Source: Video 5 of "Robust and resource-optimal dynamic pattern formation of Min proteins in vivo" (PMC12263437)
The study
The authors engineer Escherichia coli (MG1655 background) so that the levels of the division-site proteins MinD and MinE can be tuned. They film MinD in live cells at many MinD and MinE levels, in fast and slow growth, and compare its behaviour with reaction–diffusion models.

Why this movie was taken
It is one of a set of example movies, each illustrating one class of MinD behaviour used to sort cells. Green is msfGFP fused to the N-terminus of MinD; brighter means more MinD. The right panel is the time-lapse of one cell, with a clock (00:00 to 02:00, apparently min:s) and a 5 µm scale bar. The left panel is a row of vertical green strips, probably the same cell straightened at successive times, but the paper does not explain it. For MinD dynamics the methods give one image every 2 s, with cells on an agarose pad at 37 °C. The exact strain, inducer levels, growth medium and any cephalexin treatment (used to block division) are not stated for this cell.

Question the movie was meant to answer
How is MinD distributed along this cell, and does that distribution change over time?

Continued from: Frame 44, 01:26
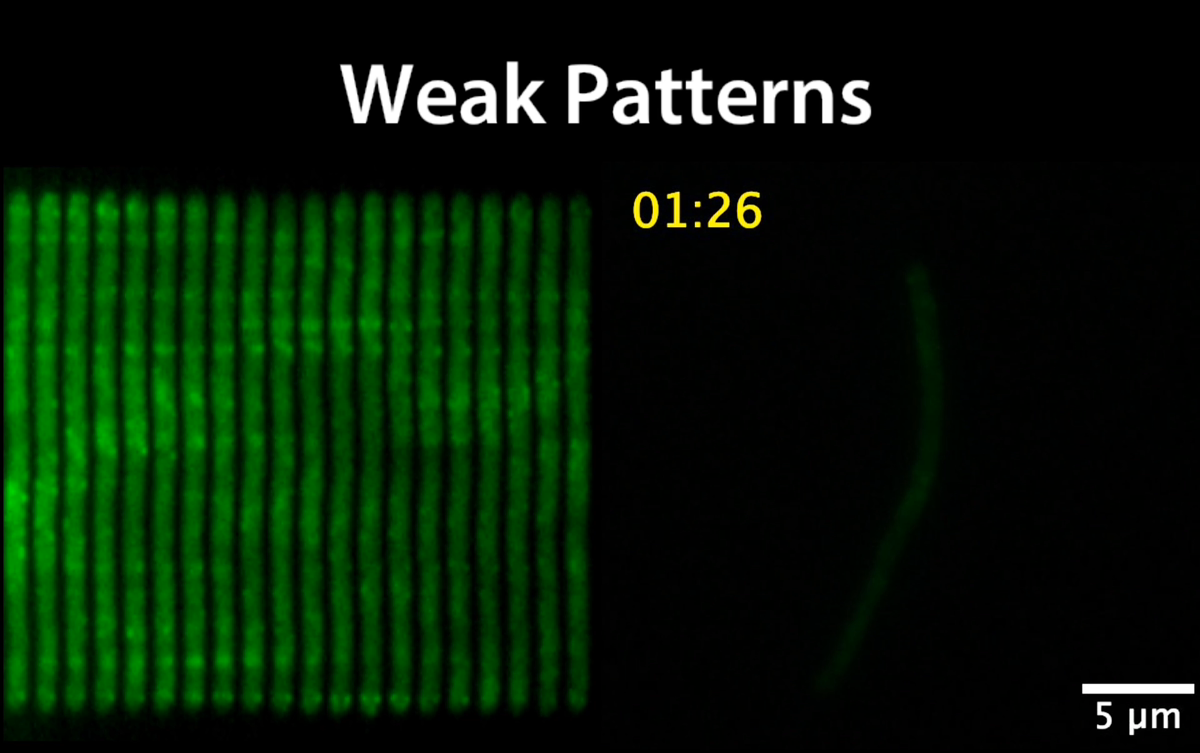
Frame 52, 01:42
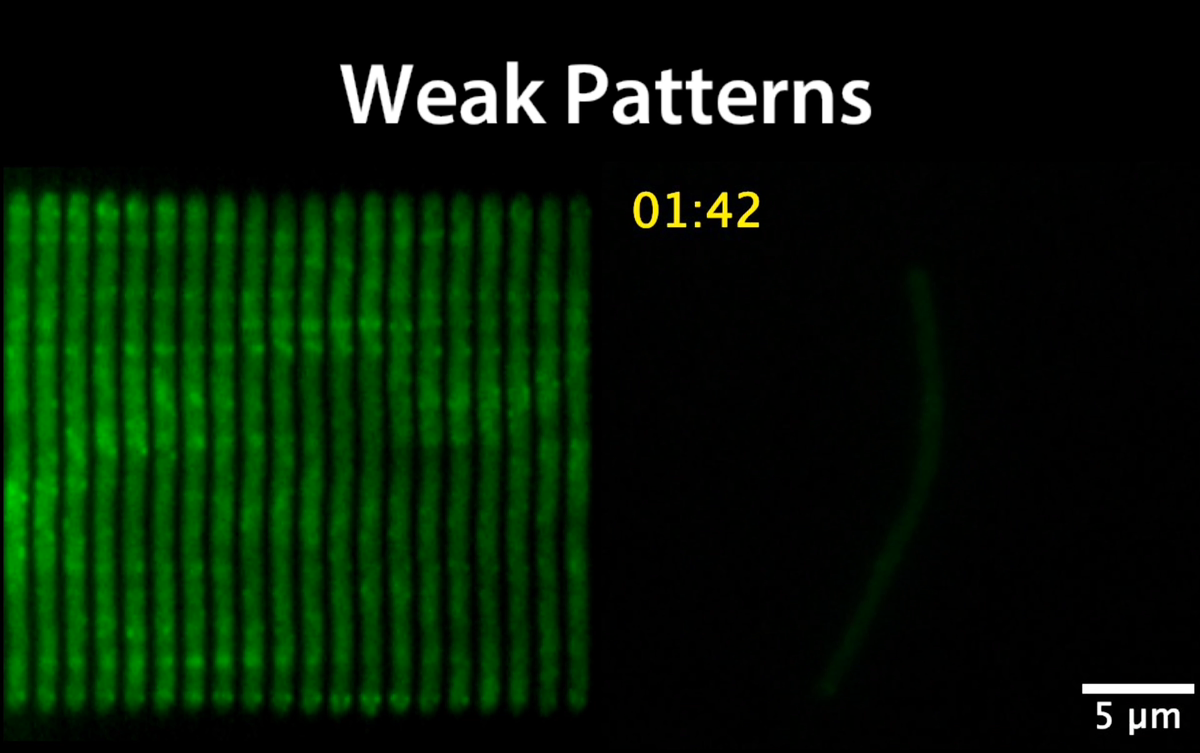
MinD fills the bend, then leaves it nearly even again. The zone that reached the bend at 01:26 peaks there at 01:28, about 35% above its usual level, and is still present at 01:30. By 01:32 it has almost gone, and at 01:34 the bend is a little poorer in MinD than usual. A stretch within about 3 µm of the curved half's pole is weakly enriched until 01:34. A tiny focus then stands about 4 µm from the bend in the curved half at 01:32 to 01:34 and flickers there again at 01:38. By 01:42 neither half is clearly richer.

That tiny focus returns to the site of the focus at 00:08 to 00:10, within 0.5 µm of the nearer of the two bands that stalled at 00:16 to 00:24. A preferred binding site there is therefore more likely than chance alone, although each focus is short-lived.

The bend has now filled at about 00:06, 00:38, 00:58 and 01:28, each time for about 6-10 s. Recruitment probably starts locally and then loses to MinE-driven release before it draws in much of the pool. Further dimming, probably bleaching, leaves less fluorescent MinD to reveal weak patches, so the even profile at 01:36 to 01:42 need not mean the system has become quieter.

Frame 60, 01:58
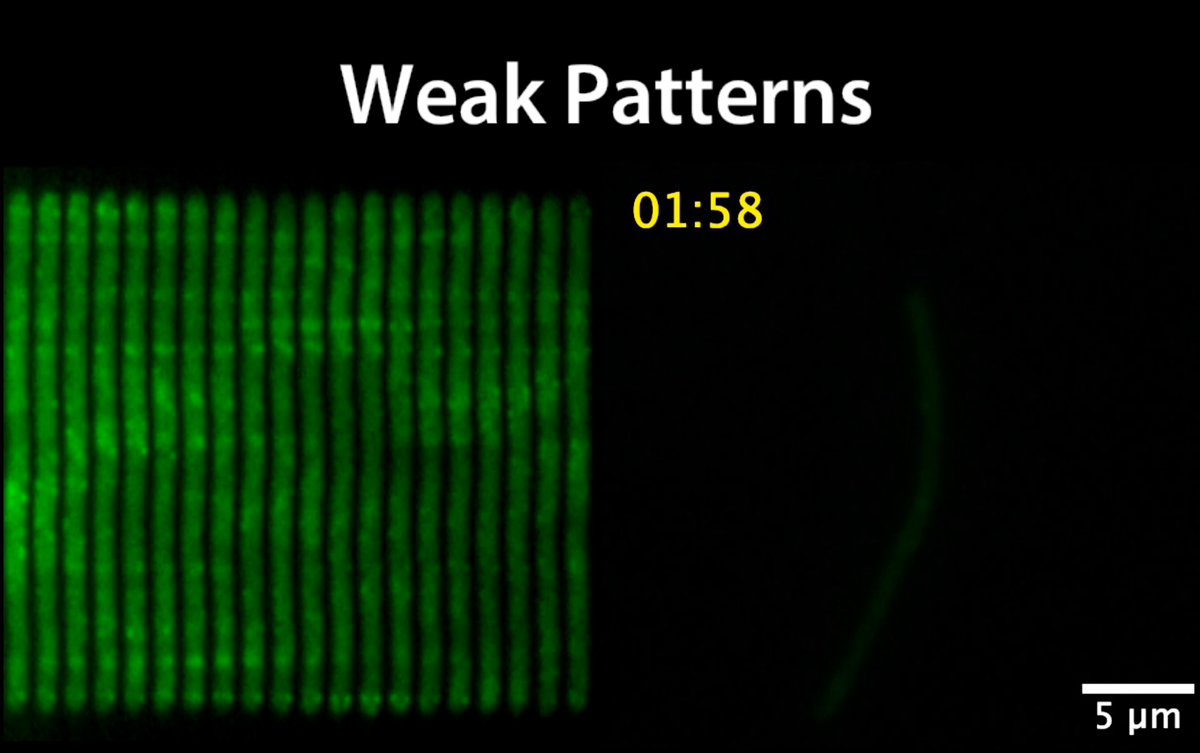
MinD again forms a weak zone in the curved half and then at the bend. A focus appears about 3.5 µm from the bend at 01:44, and by 01:50 a brighter patch stands about 4 µm from the curved half's pole, more than 2 µm farther on, where it lasts to 01:54. By 01:56 it has faded and MinD gathers at the bend instead, still there at 01:58 with a second weak patch in the adjoining straighter half. A faint patch 3-4 µm from the straighter half's pole, at about 01:50 to 01:54, also fades. The cell shifts bodily by about 1 µm, mostly between 01:54 and 01:56, without lengthening, so that is not MinD movement.

Over the whole movie MinD redistributes most clearly in the first 40 s, but weak zones keep forming after that, with contrast about a third lower. The bend fills at about 00:06, 00:38, 00:58, 01:28 and 01:57, and sites rich in MinD tend to be poor about 12 s later. That suggests a delayed release, as MinE would give, but five irregular visits do not prove a period. The cell probably sits near the edge of the conditions that sustain Min patterns: recruitment starts enrichments, but MinE-driven release, or too weak a MinD feedback, keeps them small. Noise could trigger such patches even below that threshold. MinE levels are not shown.

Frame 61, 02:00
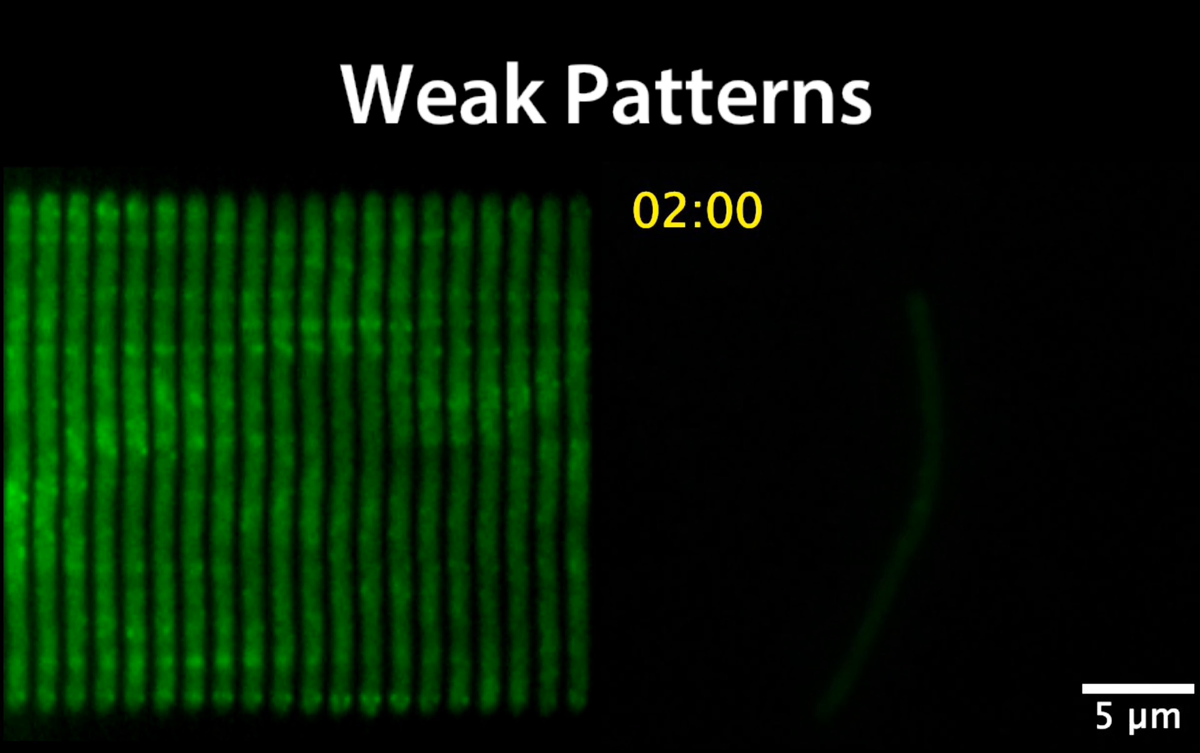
MinD stays spread along the whole filament in these last 2 s, with no polar cap or emptied half forming. The weak patch at the bend is still there at 02:00, so this visit has lasted about 4 s, and it repeats a place MinD has filled several times before. That favours the bend as a site where MinD rebinds.

The strips match the first 20 images, 00:00 to 00:38, in order, and show enrichment fading and returning at a few fixed positions along the cell, including the bend. The same fine positions reappear in the later part of the movie, after the cell has shifted, so they belong to the cell rather than to the camera field. Some local feature of the envelope or cell interior may bias where MinD attaches, while recruitment and MinE-driven release set when it accumulates; the feature itself is not imaged.

The authors class this cell as having weak patterns. That fits a Min system that keeps redistributing a small part of its MinD but never organises most of the pool into a full oscillation.

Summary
MinD cycles between membrane and cytoplasm: from other work, ATP-bound MinD recruits more MinD and MinE, and MinE triggers its release. In this undivided filament, about 20 µm long, the cycle moves only a small part of the MinD pool. At 00:00 MinD is modestly enriched in the straighter half. By 00:06 the enrichment has moved to the bend, and by 00:12 it has split into small foci there and just beyond. From 00:16 to 00:24 it stalls as two narrow bands in the curved half, re-forms nearer the bend at 00:28 to 00:36 and reaches the bend by 00:38. After that the zones are fainter but do not stop: MinD fills the bend again at about 00:58, 01:28 and 01:57, and the curved half in between. Between 01:14 and 01:28 a weak zone shifts about 4 µm back to the bend. Loss at one place with gain at another suggests release and rebinding rather than sliding. Recruitment probably starts patches that MinE disperses, although MinE is not imaged. The signal falls to about a quarter, probably mostly by bleaching.

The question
MinD occupies the whole cell at every time, with weak local enrichments on a high background. That distribution changes throughout: the zone leaves the straighter half (00:00 to 00:06), breaks into foci (00:12), stalls in the curved half (00:16 to 00:24) and returns to the bend (00:38), and weaker zones keep alternating between the curved half and the bend to the end. The strips are the first 20 images (00:00 to 00:38) and show the same early sequence. The later zones, about 15-35% above what each site usually holds, last for several seconds and show along both sides of the cell, so they are above noise. No strong polar cap or emptied half ever forms. The bend fills every 20-32 s, similar to the roughly 30 s cycle of a typical oscillating cell in the same set, but this is not regular enough here to prove a period.

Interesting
First, MinD foci recur at a few positions, including the bend, the site of the stalled bands and a spot nearly 2 µm from the straighter half's pole. The fine profiles of separate thirds of the movie match best with no displacement, even though the cell shifts by about 2 µm, so I am fairly sure the sites are real and fixed to the cell, but unsure of the cause. Local lipids, envelope features or gaps between nucleoids might favour binding. Imaging MinD with DNA and cardiolipin markers would help.

Second, places rich in MinD tend to be poor about 12 s later, more strongly than expected from random flicker with the same persistence. A delayed release by MinE could do this, leaving a damped or noise-driven oscillation just short of a full pattern; confidence is moderate for the effect and low for the cause. Imaging MinE together with MinD, and raising or lowering MinE in such cells, would test it.

Third, patterning weakens by about a third to 40% as fluorescence falls, and the cell does not measurably lengthen in two minutes. Light damage or lower energy supply could disturb MinD's ATP cycle. A cell with travelling waves in the same set keeps most of its contrast while losing about half its signal, so dimming does not always weaken a pattern, but the light doses may differ; confidence is low. Varying the light dose and imaging interval while measuring elongation would separate these.

